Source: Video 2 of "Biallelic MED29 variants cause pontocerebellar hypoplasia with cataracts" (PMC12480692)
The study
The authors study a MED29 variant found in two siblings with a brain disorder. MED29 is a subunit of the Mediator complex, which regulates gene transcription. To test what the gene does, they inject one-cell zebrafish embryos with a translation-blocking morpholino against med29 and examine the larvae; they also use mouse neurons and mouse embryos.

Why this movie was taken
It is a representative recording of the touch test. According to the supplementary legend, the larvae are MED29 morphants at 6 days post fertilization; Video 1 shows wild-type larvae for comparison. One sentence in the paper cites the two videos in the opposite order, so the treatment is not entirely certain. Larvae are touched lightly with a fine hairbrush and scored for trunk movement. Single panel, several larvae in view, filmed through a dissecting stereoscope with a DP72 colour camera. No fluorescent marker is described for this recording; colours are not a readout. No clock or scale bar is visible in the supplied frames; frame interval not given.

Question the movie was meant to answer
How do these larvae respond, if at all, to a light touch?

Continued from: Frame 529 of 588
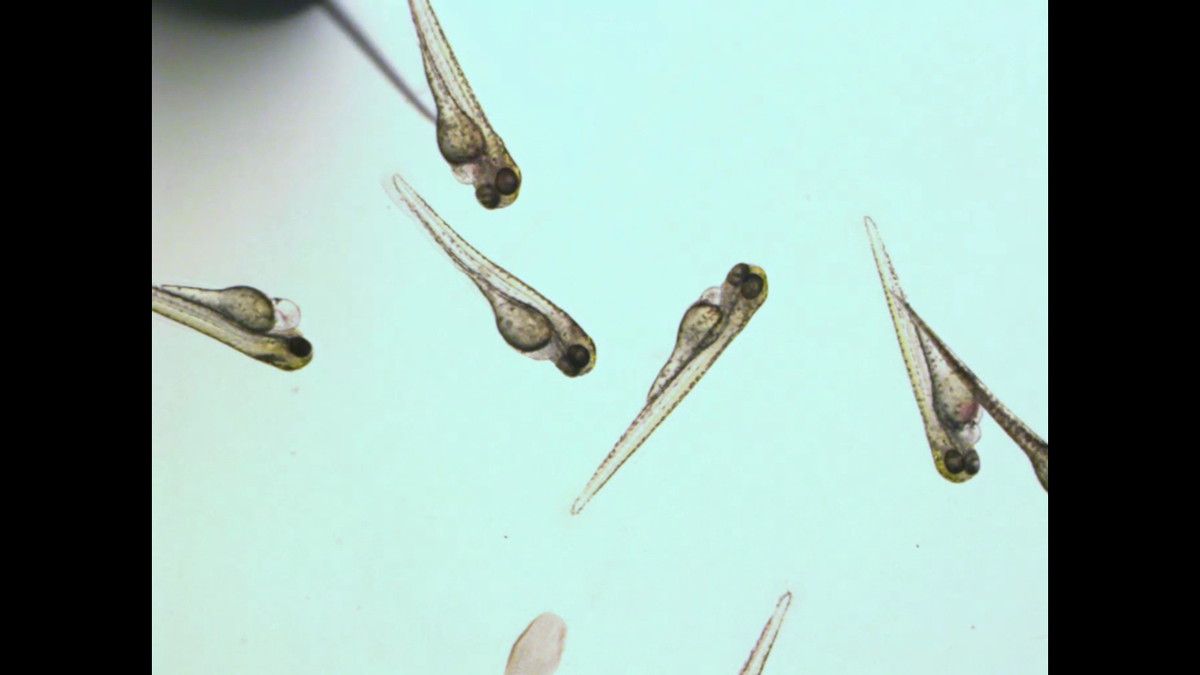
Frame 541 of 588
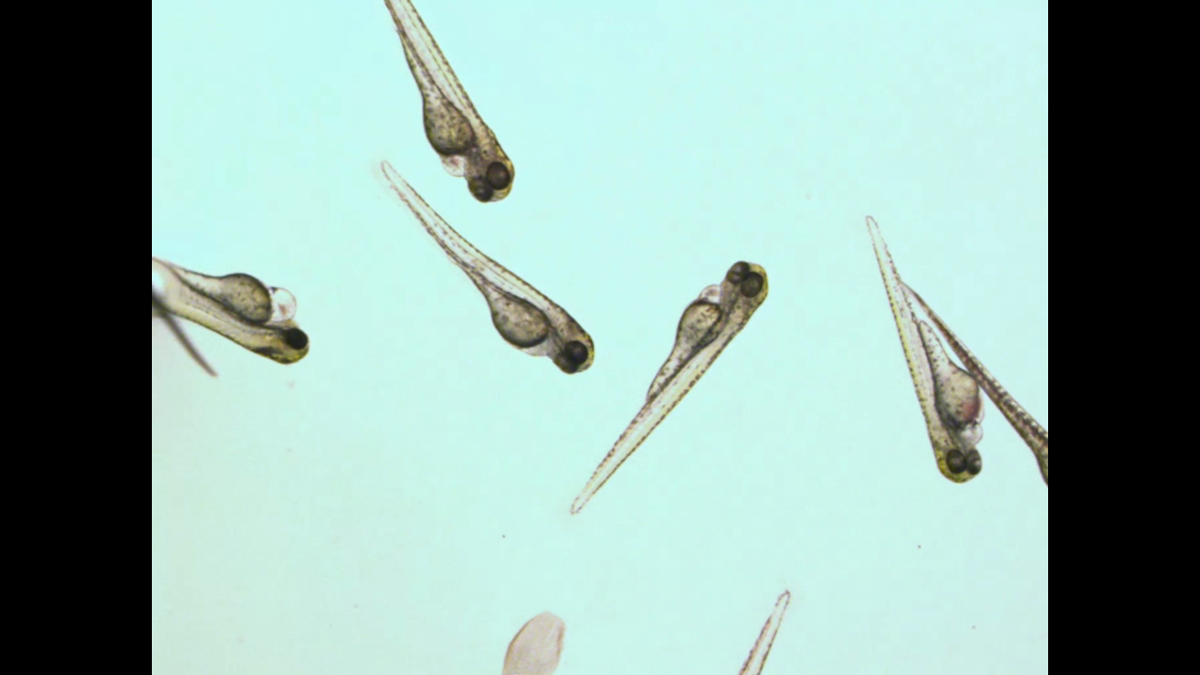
A new larva, lying apart from the others with its tail out of view, is now tested and shows no visible escape. The bristle first overlaps its yolk, then lies across the trunk with its tip beyond the back. The head and yolk hold their place while the visible trunk tilts slightly toward the belly side. That fits pushing better than a C-bend, though the dimpled water surface around the bristle may distort part of the tilt. Skin contact is unproven and very recent, and the hidden tail could be moving, so this silence is weak evidence of a raised threshold.

The larva pressed before stays quiet after release, shifting slightly without bending, so no delayed response follows its repeated contacts.

The second responder's tail shifts early off its neighbour's yolk, bows gently and then stays still. This may be a last weak contraction or elastic settling; either way, its rhythmic bout has not resumed.

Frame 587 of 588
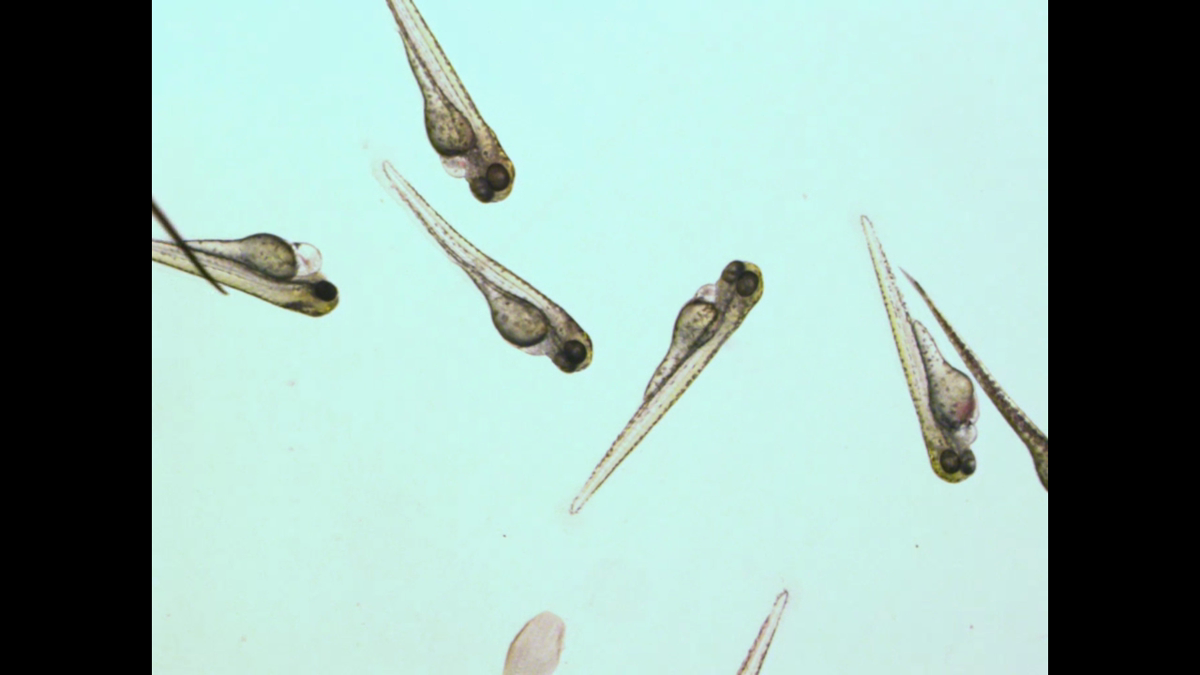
The newly tested larva still shows no visible escape, so it ends the movie among the non-responders. It lies still while the bristle stays across its trunk, then shifts by roughly a fifth of a body length, mostly ventrally, as the bristle moves the same way by a similar amount. Its visible trunk stays straight, and a larva on its side cannot readily slide ventrally by left-right myotome bending, so it was probably pushed. The match also makes skin contact much likelier than before. It then stays put as the bristle slips past its back and crosses again, though its hidden tail could have twitched. Its heart is still working: the strand in the swollen pericardial sac reddens once more near frame 544, as it has about every 51 frames. Poor circulation could therefore lower its vigour. The second responder's visible tail swings once toward its neighbour and back at about 544, then stays quiet, so its bout has not resumed, and the others only drift slightly.

Across the movie, two larvae gave slow but prolonged escapes after repeated or sustained contact, while others stayed still. That argues against general paralysis. The wild-type larvae also wait under the bristle but then leave in one or two images, so weak thrust is the clearer difference and a raised threshold is less secure. Sensory, central and muscle causes, or general ill health, remain unresolved.

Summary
In larval zebrafish, touch excites trigeminal or trunk sensory neurons; reticulospinal cells and spinal circuits then drive motor neurons and myotomes. Most larvae here lay on their sides and moved only when pushed. With no clock, frame numbers must serve as times, and each camera image is held for three or four frames.

The first larva took repeated tail strokes without escaping (147–177). Its neighbour, stroked from about 177, began to swim at 203, left view head first by 218, and went on moving and turning until about 252. A bystander that it struck bent and rolled (214–229), but later stayed unbent under sustained pressure on its belly side (267–312). A second larva escaped from firm pressure at 372, kept bending and turning until about 421, and swam again without the brush, reversing its bends repeatedly (462–522). Two larvae at the field's edge were pushed without visible escape (458–587).

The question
The movie answers this partly. Responses are infrequent and weak: of about six larvae apparently contacted, two clearly swam (203, 372). Their swims were slow, with the head gaining at most about a third of a body length between successive images, yet prolonged. In the wild-type recording, four larvae left their places, at least three after contact; one gained about a body length in a single image step, and all were out of view within one or two. Those larvae too waited through long contact, so the delay before responding does not by itself show a raised threshold. Paralysis of all larvae is excluded. The clearest difference is slow acceleration, as the legend states, plus more non-responders. Uncertain contact force, bodies out of view, the coarse image interval and few animals prevent latency or scoring. The healthier look and faster bursts in the other recording fit the legend's labels over the reversed citation, but do not prove that Med29 loss is the cause.

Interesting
First, the larvae retain large yolks, several have apparent pericardial oedema, and they look about a fifth shorter than the wild type if the magnification is equal. The missing swim bladder and side-lying posture are not specific, since the wild-type larvae share them. In one non-responder a thin strand in the swollen sac reddens eleven times, about every 51 frames, probably a stretched heart filling. At an assumed 30 frames per second that would be only about 35 per minute. I am confident of the rhythm, less of its rate. Poor circulation, delay or morpholino toxicity could weaken responses indirectly. Heartbeat imaging, morpholino-resistant med29 mRNA rescue and a genetic mutant would test this.

Second, rhythm and thrust seem to come apart. The second responder reversed its bends over some seventeen successive images, yet travelled little. Long episodes are typical of 2–3 days and short ones of 4–5 days (PMC7029186), so immature spinal circuits are one guess; weak muscle, poor motor-neuron recruitment or drag are others. I am sure of the bends, unsure of the cause. High-speed video, motor-nerve recordings and direct muscle stimulation would separate them.

Third, response probability differed between animals, and the bystander bent only when another larva struck it. Stimulus strength, threshold or health could explain this; confidence is low. Calibrated filaments, with calcium imaging of sensory and Mauthner neurons in both groups, could locate any block.

